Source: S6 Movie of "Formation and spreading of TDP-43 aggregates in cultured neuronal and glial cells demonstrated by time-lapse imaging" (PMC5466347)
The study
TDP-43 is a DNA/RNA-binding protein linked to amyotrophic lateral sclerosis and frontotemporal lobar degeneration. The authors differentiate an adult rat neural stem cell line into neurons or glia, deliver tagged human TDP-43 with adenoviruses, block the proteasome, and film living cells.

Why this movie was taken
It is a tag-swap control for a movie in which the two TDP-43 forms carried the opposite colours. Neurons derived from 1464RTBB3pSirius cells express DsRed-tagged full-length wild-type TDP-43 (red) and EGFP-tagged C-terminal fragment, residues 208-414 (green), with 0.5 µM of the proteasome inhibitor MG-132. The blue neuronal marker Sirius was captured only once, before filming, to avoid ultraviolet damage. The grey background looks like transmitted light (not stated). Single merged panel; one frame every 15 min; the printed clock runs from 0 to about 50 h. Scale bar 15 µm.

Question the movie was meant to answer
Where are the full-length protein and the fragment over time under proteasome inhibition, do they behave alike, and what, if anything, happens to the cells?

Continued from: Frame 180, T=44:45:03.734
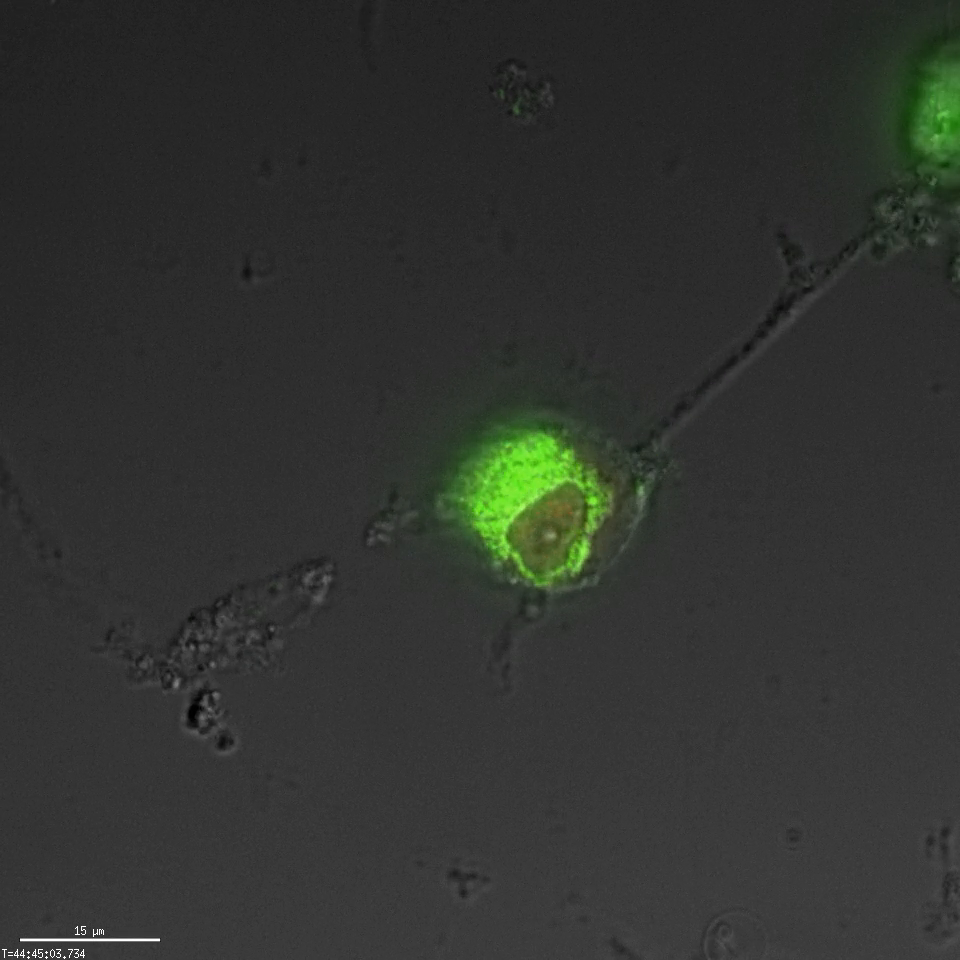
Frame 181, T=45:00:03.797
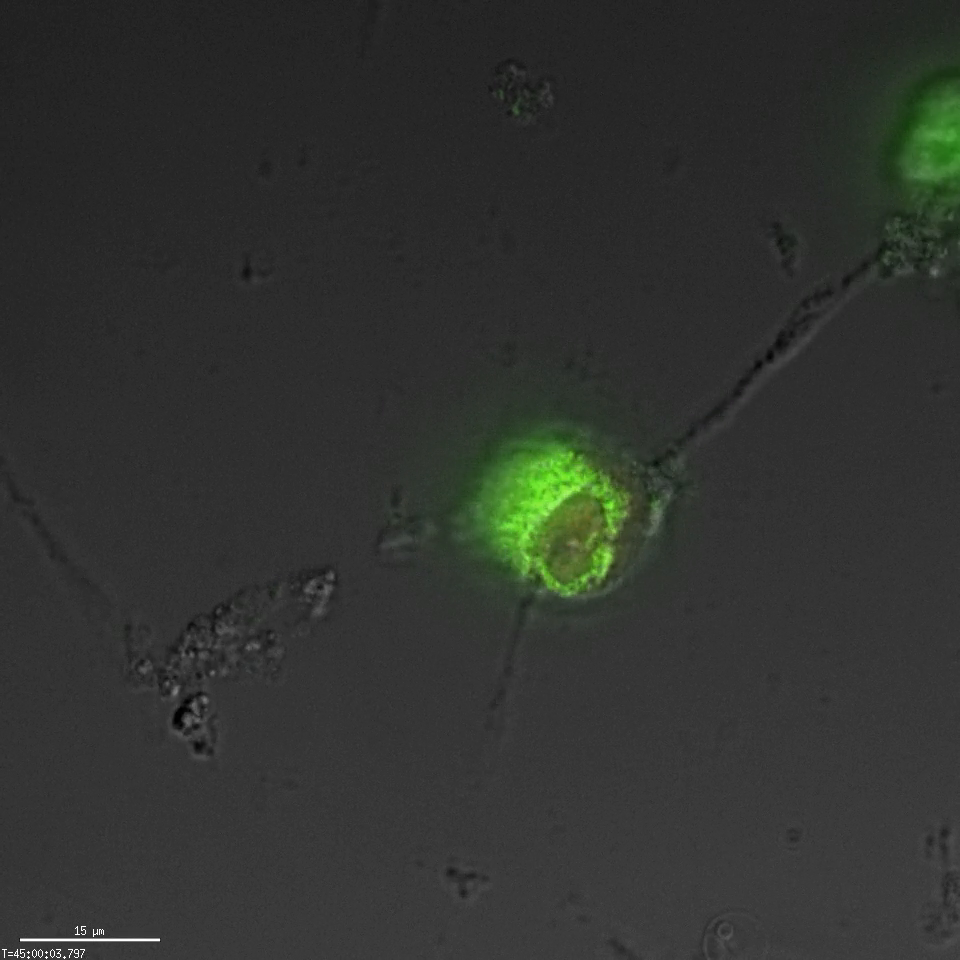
The corpse is tugged and tilted again, so its return toward the earlier position was brief. Its nucleus moves about 2.5 µm, mostly away from the fragment-rich side, and appears narrower as the outer EGFP–208-414 cytoplasm loses focus. That this side blurs, sharpens and blurs again with traction strengthens the case for tilting over fragment loss. The adjoining granular tuft follows by about 1–2 µm while the larger clump stays put, so the tuft is probably still tethered to the corpse.

The living neurite swings sideways by about 2 µm. Its side branch no longer joins the shaft, leaving a granular piece behind; the branch probably broke or pulled free, unless its link is out of focus. A split, spindle-like thickening on the shaft may be its retracted base. Beyond the corpse, the other process loses its basal swelling and pulls thin and straight, suggesting tension there too.

The nucleus keeps its weak DsRed signal through the tug, so pulling does not visibly tear it open; defocus prevents a test of exchange with the granular cytoplasm.

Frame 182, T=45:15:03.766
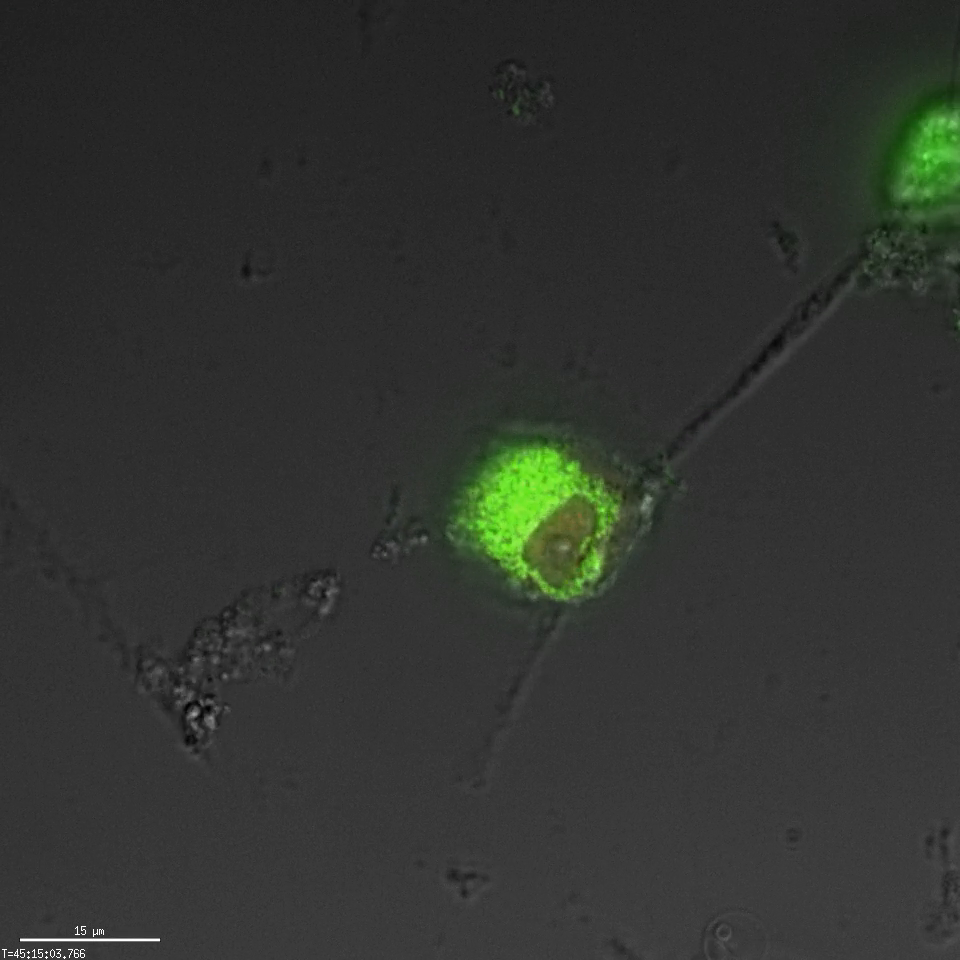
The corpse settles back again, probably because the living neuron relaxes its pull. The EGFP-bright neuron advances: the granular base of its neurite moves about 2 µm toward the corpse while the contact at the rim stays nearly fixed, so the span between them shortens. The dead nucleus returns about 1 µm toward the fragment-rich side, whose EGFP–208-414 granules regain sharp focus and full extent. This repeated reversal favours tilting over fragment loss, although a small focus change may contribute, because the tuft and the neuron's soma also look sharper.

The split thickening on the neurite closes into one granular shaft, consistent with the branch's base being reabsorbed; the detached piece stays put. Beyond the corpse, the process shifts its base about 3 µm and its visible tip lies several micrometres farther out, through extension or better focus.

The DsRed channel holds steady in the nucleus around the pale central spot, and its faint haze in the shell does not clearly increase, so the movement expels no detectable full-length TDP-43.

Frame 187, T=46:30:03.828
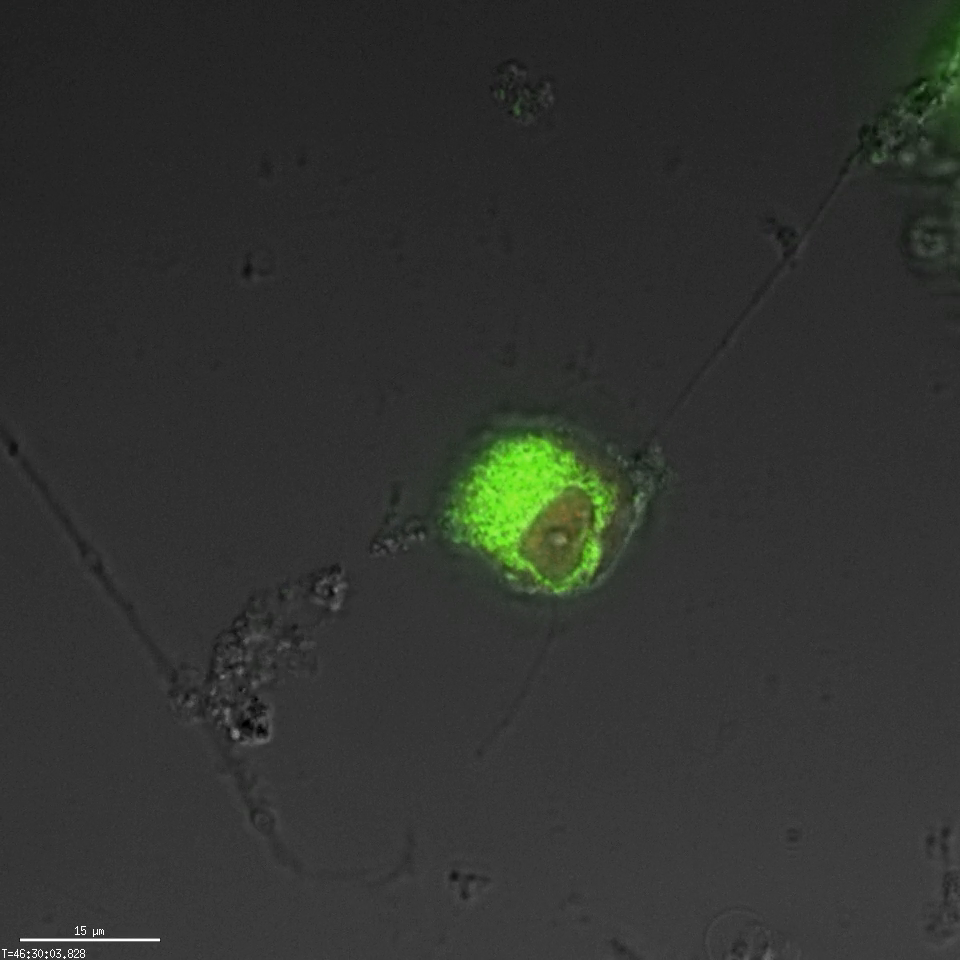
The living neuron withdraws, draining its neurite to a thread. The process stays thick and granular until 46:00, turns lumpy at 46:15 and is a thin straight filament by 46:30, as the EGFP–208-414-bright soma migrates almost out of view. Its cytoplasm probably flows back toward the soma, leaving a tethered strand; early degeneration could also bead and thin it, but no lysis is visible. The process beyond the corpse thins over the same period, supporting my view that it belongs to the same neurite.

The corpse shifts less than about 1 µm, so little of this pull now reaches it. Its EGFP granules stay outside the nuclear outline, although both compartments now carry DsRed-channel signal.

A second living process meets the distant granular clump, which bunches up at 45:45, then stretches out again. A faint, branched, growth-cone-like tip appears beyond it, and by 46:30 the process extends roughly 25 µm past the clump, ending in a curved tip. Neurite outgrowth therefore persists after 46 h under MG-132.

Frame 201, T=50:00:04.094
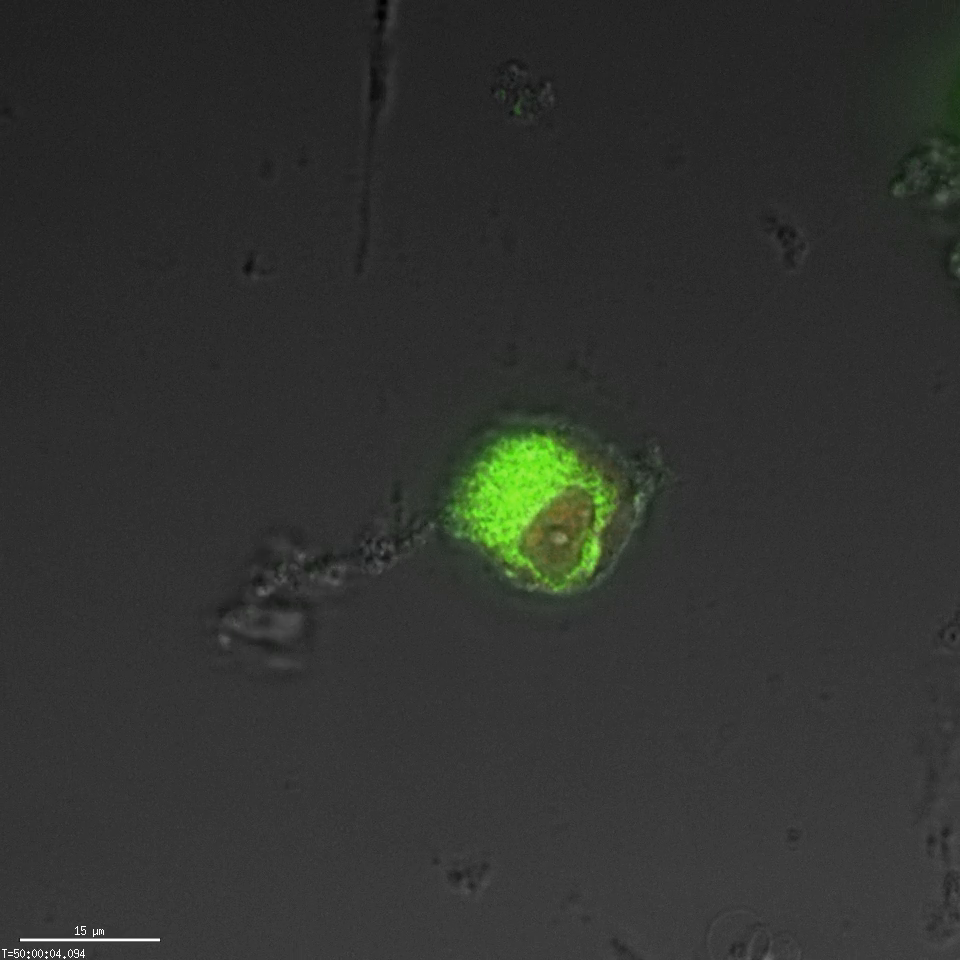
The last living contacts leave the corpse, which keeps its fragment granules outside the nucleus to the end. The EGFP-bright neuron's thread fades at the rim by 47:00 and is gone by 47:45, as is the process beyond the corpse, strengthening the case for a single neurite that retracted. The corpse barely moves afterward. The DsRed channel rises slightly further in the nucleus and stays well above its post-rupture level among the EGFP–208-414 granules, so weak red in either place cannot be assigned confidently to full-length TDP-43.

The second process straightens by 47:00 and reaches beyond the field, but is gone by 49:15. By 49:30 the granular clump swings around its end nearest the corpse, and by 50:00 back with its free end blurred. The neurite had probably anchored it, and it is now debris drifting on a flexible tether to the corpse. Meanwhile another process extends roughly 20 µm into view, so outgrowth continues to 50 h.

This neuron died without first forming a dominant fragment inclusion or lastingly capturing full-length TDP-43. MG-132 toxicity and fragment toxicity cannot be separated here.

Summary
Two TDP-43 forms occupy separate compartments in the living central neuron. The DsRed–full-length protein, which carries a nuclear localization signal, stays nuclear, roughly doubles by about 9 h and then levels off. The EGFP–208-414 fragment, which lacks the signal, stays cytoplasmic, gathers beside the nucleus from about 6¾ h and brightens more than twentyfold by 25½ h. Slower degradation and continued synthesis could both contribute. It forms a mottled cap with a transient bright spot but no dominant inclusion, and the nucleus flattens against the cap. Nuclear DsRed falls from 25:45, a smooth lobe balloons from 26:00, and by 27:00 almost all nuclear DsRed is gone. This suggests swelling and membrane rupture by lytic death or secondary necrosis. The corpse keeps coarse EGFP granules to 50 h. Surrounding neurites largely withdraw, but some outgrowth continues, and one living neurite tugs the corpse between about 41 and 46 h.

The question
The movie answers this partly. The two forms do not behave alike in life: full-length protein stays nuclear while the fragment accumulates in cytoplasm (0:00, 12:00 and 22:15). The DsRed puncta at 21:15 are gone by 21:30, so they do not show lasting co-aggregation. Higher-dose MG-132 moved endogenous TDP-43 into the cytoplasm of other cultured neurons (PMC3146516); this cell did not show that before rupture. In the opposite-tag movie, one neuron likewise balloons a clear shell at about 34 h and loses nuclear full-length protein while its fragment granules remain, so that pattern does not depend on which tag is used. A brighter neuron there gains EGFP-channel signal in its fragment-rich cytoplasm before dying, which may be full-length protein or DsRed's own green emission, so exclusion may not be universal. The cause of death is unclear, because only one neuron here is followed to death and no untreated or fragment-free cell is shown.

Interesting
Fragment granules survive rupture whereas full-length protein is lost, so the two forms differ in mobility as well as address. The retention is clear; whether the granules are aggregates or organelle-trapped protein is not. Photobleaching recovery before death, detergent extraction, and phospho-TDP-43, p62 and LAMP1 staining could distinguish these.

The corpse reddens after death. DsRed-channel signal falls to a minimum near 27¼ h, then climbs slowly in the nucleus and among the fragment granules, while a living EGFP-bright neuron shows no such reddening. The rise is clear, its cause speculative: DsRed maturation, EGFP oxidation or autofluorescence. Late overlap should therefore not be read as co-aggregation. An EGFP-only corpse imaged in the red channel would test this.

Another EGFP-bright neuron still works a neurite between about 40 and 46 h, long after the central neuron dies. Fragment abundance may therefore not set the time of death alone. I am only moderately confident, because its soma is at the field's edge and out of focus. Tracking many cells' EGFP levels with a membrane-permeability dye and a caspase reporter would test this.

